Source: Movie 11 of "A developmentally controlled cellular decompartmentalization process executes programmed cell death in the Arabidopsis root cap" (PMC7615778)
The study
The authors film lateral root cap cells, which die as a normal part of root development, in living Arabidopsis seedlings. Fluorescent reporters and ion sensors follow what happens inside the cells, in wild type and in smb-3, a mutant lacking the root cap transcription factor SOMBRERO.

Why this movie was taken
It shows the root of a 5-day-old smb-3 seedling expressing the calcium sensor NLS-YC3.6, targeted to nuclei, under the SMB promoter. Left: the fluorescence images; in the matching figure cpVenus is green and CFP magenta, probably the same here. Right: false-colour cpVenus/CFP ratio, which rises with calcium; no colour key is given. Loss of nuclear fluorescence is used to read nuclear envelope breakdown. Each frame is a maximum projection of 3 confocal slices, registered to compensate for root growth. The clock (h:min:s) runs from 0 to 1 h 24 min, about 3 min per frame. No scale bar.

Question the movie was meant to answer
Does nuclear calcium change in root cap cells that die without SOMBRERO, and how does any change relate in time to loss of the nuclear signal?

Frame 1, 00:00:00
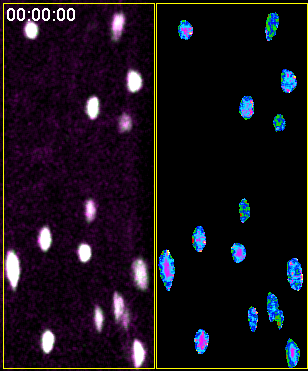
Lateral root cap cells form a sheath around the root meristem, and in wild type they die on schedule as they reach the elongation zone. SOMBRERO, a NAC transcription factor, equips them for this by switching on death-associated genes, including nucleases and proteases that clear the corpse. From other work, smb mutant cells outlive that deadline, are carried into the elongation zone, and die late with poor clearance. The movie asks whether such a death still involves a nuclear calcium change.

In YC3.6, calcium-bound calmodulin folds against its partner peptide, bringing CFP and cpVenus closer and raising the FRET ratio. The NLS concentrates the sensor inside nuclei, so a failing envelope should let it spill out and dilute.

For now, the cells appear intact: about fifteen nuclei retain the sensor with clear boundaries against nearly empty cytoplasm. Many nuclei are stretched in one shared direction, probably the root axis, as expected in elongated cells. None stands out with a uniformly distinct ratio, so no calcium surge is evident. Dimmer nuclei may simply express less sensor or lie deeper, and the ratio differences between dim and bright nuclei may reflect noise or saturation rather than calcium. Nothing yet identifies which cell, if any, will die.

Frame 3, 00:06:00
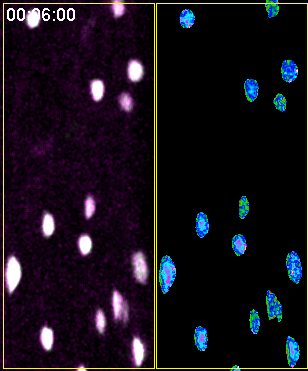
The cells are still alive as far as the sensor shows, and no death has begun: every nucleus that can be followed keeps NLS-YC3.6 inside a sharp boundary, with no spill into the cytoplasm.

What does change is where nuclei sit. Upper nuclei travel toward one end of the field while several lower ones barely move, so the gap between the groups widens. Residual stretching after registration would fit cells elongating with the root. Growth alone is not enough, because nearby nuclei move by very different amounts, and the large nucleus on the left flank of the lower group drifts slightly the opposite way. Probably actin-myosin transport, which moves nuclei in other plant cells, contributes.

The ratio shifts modestly in several bright nuclei at once, most clearly in an upper one between 3 and 6 min. A shift shared by separate cells, without a change in nuclear integrity, more likely reflects focus, bleaching or saturation than a death-linked calcium signal.

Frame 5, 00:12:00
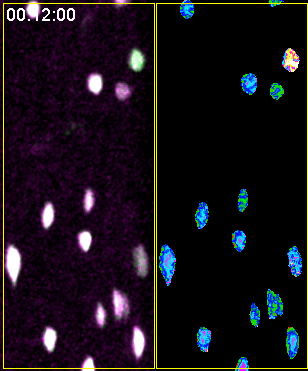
Two smb-3 cells have now raised nuclear calcium sharply, one after the other, while their nuclei still hold the sensor. The large, dim nucleus on the right flank of the lower group jumps to a high ratio at 9 min and is back near baseline by 12 min, so its peak lasted under about 6 min. By then the rightmost nucleus of the upper group has jumped in turn. In both, cpVenus rises while CFP falls through the whole nucleus, as expected if calcium-bound YC3.6 increases FRET, while nearby nuclei stay near baseline. That makes focus or bleaching unlikely and points to cell-specific signals. Calcium probably enters from the apoplast or internal stores and reaches the nucleus through pores.

The first nucleus is dimmer after its spike but still outlined. That could be early sensor leakage or a shift in depth, so envelope failure is not yet shown. The 3 min delay might suggest a spreading signal, and nuclei at intermediate levels of the root stay quiet. This is a weak test, because both responders sit on the same flank with no labelled nucleus directly between them, and the quiet ones appear to lie in other cell files.

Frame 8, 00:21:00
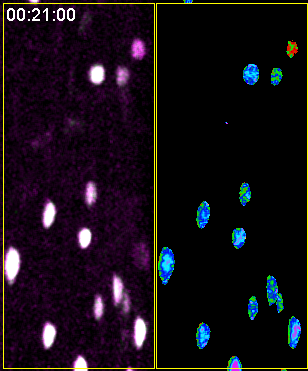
Both cells that spiked calcium now follow the same course toward probable death, about 3 min apart. The first nucleus's apparent recovery at 12 min was only a point on a continuing fall: its ratio is below baseline by 15 min, and by 21 min it is a faint, diffuse, CFP-weighted remnant, too dim for a ratio. The second nucleus passes baseline near 15 min and drops well below it by 21 min, yet is still compact and holds the sensor.

Calcium falling below rest is an unlikely explanation in a failing cell. The yellow acceptor of such sensors is sensitive to acid (PMC8471286), and dying wild-type root cap cells acidify before the vacuole collapses (PMC11530775), so acidification probably dims cpVenus; proteases cutting the sensor could also abolish FRET.

The calcium peak therefore precedes nuclear signal loss, by roughly 12 min in the first cell. Its fading fits envelope leakage, though quenching or degradation may contribute. Neighbours keep bright nuclei and steady ratios, so the process remains confined to single cells.

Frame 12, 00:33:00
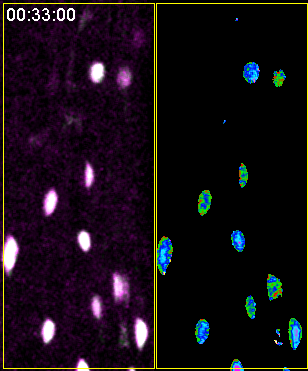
The second dying cell now loses its nuclear sensor, repeating the first cell's sequence. Its nucleus is still compact at 24 min, with a uniformly low ratio, but shrinks and fades by 27 min, is too dim for a ratio by 30 min and is almost invisible at 33 min. Signal loss thus comes about 15 to 18 min after its calcium peak, compared with roughly 12 min in the first cell, whose remnant has disappeared by 24 min. The order is the same in both: calcium rise, CFP-weighted decline, then loss.

The gradual fade suggests that NLS-YC3.6 seeps through a failing envelope and dilutes below detection in a large cell. No cytoplasmic halo is resolved, so proteolysis, quenching or drift out of focus could contribute.

No other nucleus spikes. Several survivors, including the dim neighbour in the upper group, drift modestly to lower ratios without a preceding peak, so bleaching or depth is likelier than death. In the lower group, a pair of nuclei that already overlapped slide until they lie side by side, probably in separate cells.

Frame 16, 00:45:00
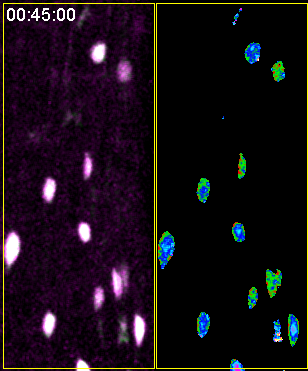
The tissue is in a quiet stretch: no further smb-3 cell starts the death sequence in these 12 min. Every well-labelled nucleus keeps its sensor and outline, and none shows a calcium peak. The second cell's probable remnant, a faint CFP-weighted smear beyond the upper nuclei, sinks almost to background without recovering, as expected for irreversible loss. The dim upper neighbour stays intact, so its low ratio does not mark imminent death.

Living cells still reposition their nuclei: the bright upper nucleus travels about three times as far as its dim neighbour, more than uniform growth would give. In the overlapping lower pair, the fainter nucleus slides from beside its partner to slightly ahead of it, supporting two nuclei rather than one breaking up.

Beside the lower right nucleus, a ragged cpVenus-weighted patch gradually brightens. Its patchy extreme ratios and lack of a nuclear outline suggest autofluorescence from wall or debris, or leaked sensor, so I would not call it a calcium rise.

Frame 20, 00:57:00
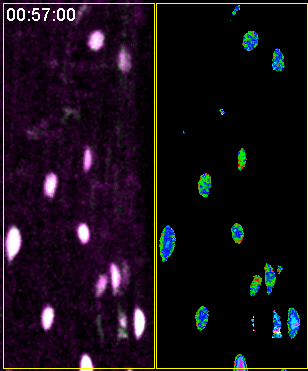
No new death sequence starts in these 12 min: no surviving smb-3 cell shows a calcium peak like those of the two dying cells, and neither of those regains its nuclear sensor.

The closest to a candidate is the fainter nucleus of the overlapping pair, which fades gradually until only a speck yields a ratio. Both lost nuclei peaked first, and this one does not, so sliding out of focus is likelier than envelope failure, though a slow leak cannot be excluded. The bright upper nucleus also dims and its ratio slips, while its dim neighbour's rises slightly; both remain compact, so neither change marks death.

Living cells keep moving their nuclei. The small nucleus below the pair tilts and travels farther than most of its neighbours, while the central one hardly shifts, again more uneven than simple elongation predicts.

The cpVenus-weighted patch persists and a thinner parallel streak becomes measurable beside it. Their shared lengthwise orientation favours wall or debris autofluorescence over leaked sensor.

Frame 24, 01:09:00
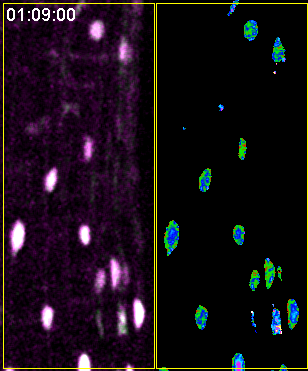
No further cell enters the death sequence: every well-labelled nucleus still holds NLS-YC3.6, and none shows a whole-nucleus calcium peak. The two dead cells do not regain their nuclear signal, consistent with irreversible loss.

The fainter nucleus of the overlapping pair now argues against a slow leak. It stays faint but stops fading, and its measurable area grows from a speck to a broken strip. A failing envelope should keep losing sensor, so this is probably an intact nucleus near the edge of the imaged depth. The lower right nucleus loses its unusually high-ratio core while staying bright and compact; easing detector saturation or a small calcium decline could explain that.

Nuclear movement remains uneven. The two upper nuclei now advance together, whereas the lower right nucleus travels and the lower left one hardly moves, fitting transport added to growth.

More lengthwise cpVenus-weighted streaks emerge along the right flank, strengthening the case for wall autofluorescence.

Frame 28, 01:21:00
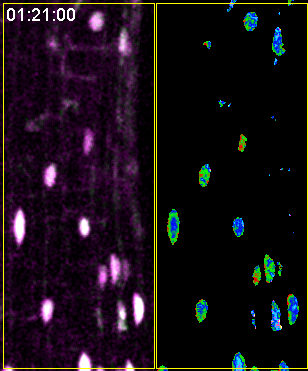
The surviving smb-3 cells still hold NLS-YC3.6 in their nuclei. None makes the abrupt, whole-nucleus calcium jump seen in the two dying cells, so confirmed death stays confined to those two.

One cell does change against the trend. The right-hand upper nucleus, the dim neighbour of earlier notes, climbs in ratio over about 12 min while it stays compact. Its cpVenus rises and its CFP hardly changes. It overlaps the cpVenus-weighted flank streaks, but the streak just above and below it is too weak to account for the whole gain, so a slow calcium rise is a serious possibility; a brighter patch of wall lying exactly over the nucleus remains the alternative.

The slender nucleus between the upper and lower groups does the opposite: it continues a slow slide toward dimmer, CFP-weighted signal. Other nuclei that never peaked, such as the small one beside the overlapping pair, slide at a similar pace, so bleaching or depth remains the better guess than death.

Faint transverse lines, probably end walls or thin cytoplasm, sharpen among the upper cells, and a weak spot, perhaps a deeper nucleus, becomes measurable. This suggests the imaged depth is shifting. Most nuclei advance together, as growth would predict, and the large left one swings into line with the root axis.

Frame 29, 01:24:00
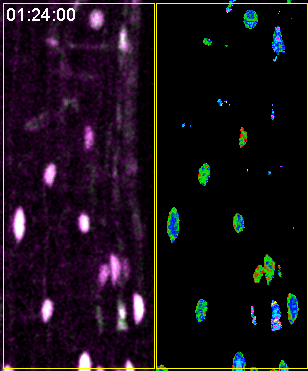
The surviving smb-3 cells end the movie with their nuclear sensor in place, and no third cell completes the death sequence. The slender nucleus between the groups stays CFP-weighted but stops fading and keeps its outline, which weakens the case for envelope failure. The right-hand upper nucleus edges to a higher, patchy ratio, its highest since the opening minutes, while other living nuclei stay low. This may be a slow calcium rise; the flank streaks overlapping it add some signal but probably not all, and recording stops too soon to tell whether this cell is starting to die. In the lower group, the small neighbour shifts until its ratio area touches the brighter nucleus of the overlapping pair, probably nuclear movement or a change in depth.

In the two cells that probably died, a brief nuclear calcium rise preceded signal loss by roughly 12 to 18 min. A calcium rise can therefore occur without SOMBRERO, although two cells sampled every 3 min cannot show that calcium causes envelope breakdown, and fading alone does not separate leakage from sensor degradation or quenching.

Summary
SOMBRERO normally switches on the genes that kill and clear root cap cells on time. In other work, smb cells die late and leave uncleared corpses (PMC11556792). NLS-YC3.6 reports two things here: calcium binding raises its cpVenus/CFP ratio, and the nucleus confines it only while the envelope and sensor last.

All labelled nuclei start intact. At 9 min the large right-flank nucleus jumps to a high ratio, and at 12 min the rightmost upper nucleus follows. Each peak is brief: the ratio is below baseline by 15 min in the first and 18 min in the second. The first nucleus is a faint remnant by 21 min and gone by 24 min. The second stays compact until 24 min, then shrinks and is almost invisible at 33 min. Neither recovers, so both cells probably died.

From 33 to 84 min no other nucleus repeats the sequence. Survivors keep their sensor and move unevenly, probably through growth plus transport. Most ratios drift slowly down, perhaps from bleaching, but the right-hand upper nucleus climbs late on, possibly a slow calcium rise.

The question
Yes: in both cells that probably died without SOMBRERO, nuclear calcium rose briefly before nuclear signal was lost. The rise shows at 9 min in the first cell and 12 min in the second, while both nuclei are still outlined. Loss follows about 12 min later in the first (21–24 min) and 15–18 min later in the second (27–30 min), with absence still evident at 45 min. In the paper's wild-type calcium movie, by contrast, two nuclei go from raised ratio to no nuclear signal within about 3 to 6 min, so loss looks slower in smb-3.

The movie answers the order clearly for these two cells, but the question overall only partly. Sampling is every 3 min, some nuclei leave the field, and the wild-type comparison rests on one movie with another promoter and age. In the paper's second smb-3 calcium movie no such bright peak appears, yet one nucleus fades over about 80 min and is then lost, so a peak may not be universal, although bleaching also dims nuclei there. Fading does not separate envelope breakdown from sensor degradation, quenching or focus, and order does not prove cause.

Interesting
1. After its peak, each dying nucleus falls below its starting ratio while still holding sensor (second cell, 18–24 min), and lower than living nuclei of similar brightness. I am confident of the fall, less of its cause: acidification, which precedes vacuole collapse in wild-type root cap cells (PMC11530775), or sensor cleavage is likelier than low calcium. A nuclear pH sensor, a calcium-insensitive YC3.6 and acceptor bleaching would separate these.

2. The two cells peak within 3 min of each other, far apart but on the same flank, while nuclei at levels between them stay quiet. No labelled nucleus lies directly between them, so a signal along that flank is not excluded. It could also be chance or a shared trigger such as mechanical stress. With two events I am very unsure. Faster imaging of larger fields, with statistics on death intervals and laser ablation of single cells, would test it.

3. A cpVenus-weighted patch appears on the right flank from about 27–30 min, and lengthwise streaks strengthen after about 57 min. Wall or corpse autofluorescence revealed by shifting depth is my moderate-confidence guess, and similar cpVenus-weighted wall outlines appear in the other smb-3 movie; leaked sensor is possible. Sensor-free smb-3 roots, spectral imaging and a wall stain with full z-stacks would tell.

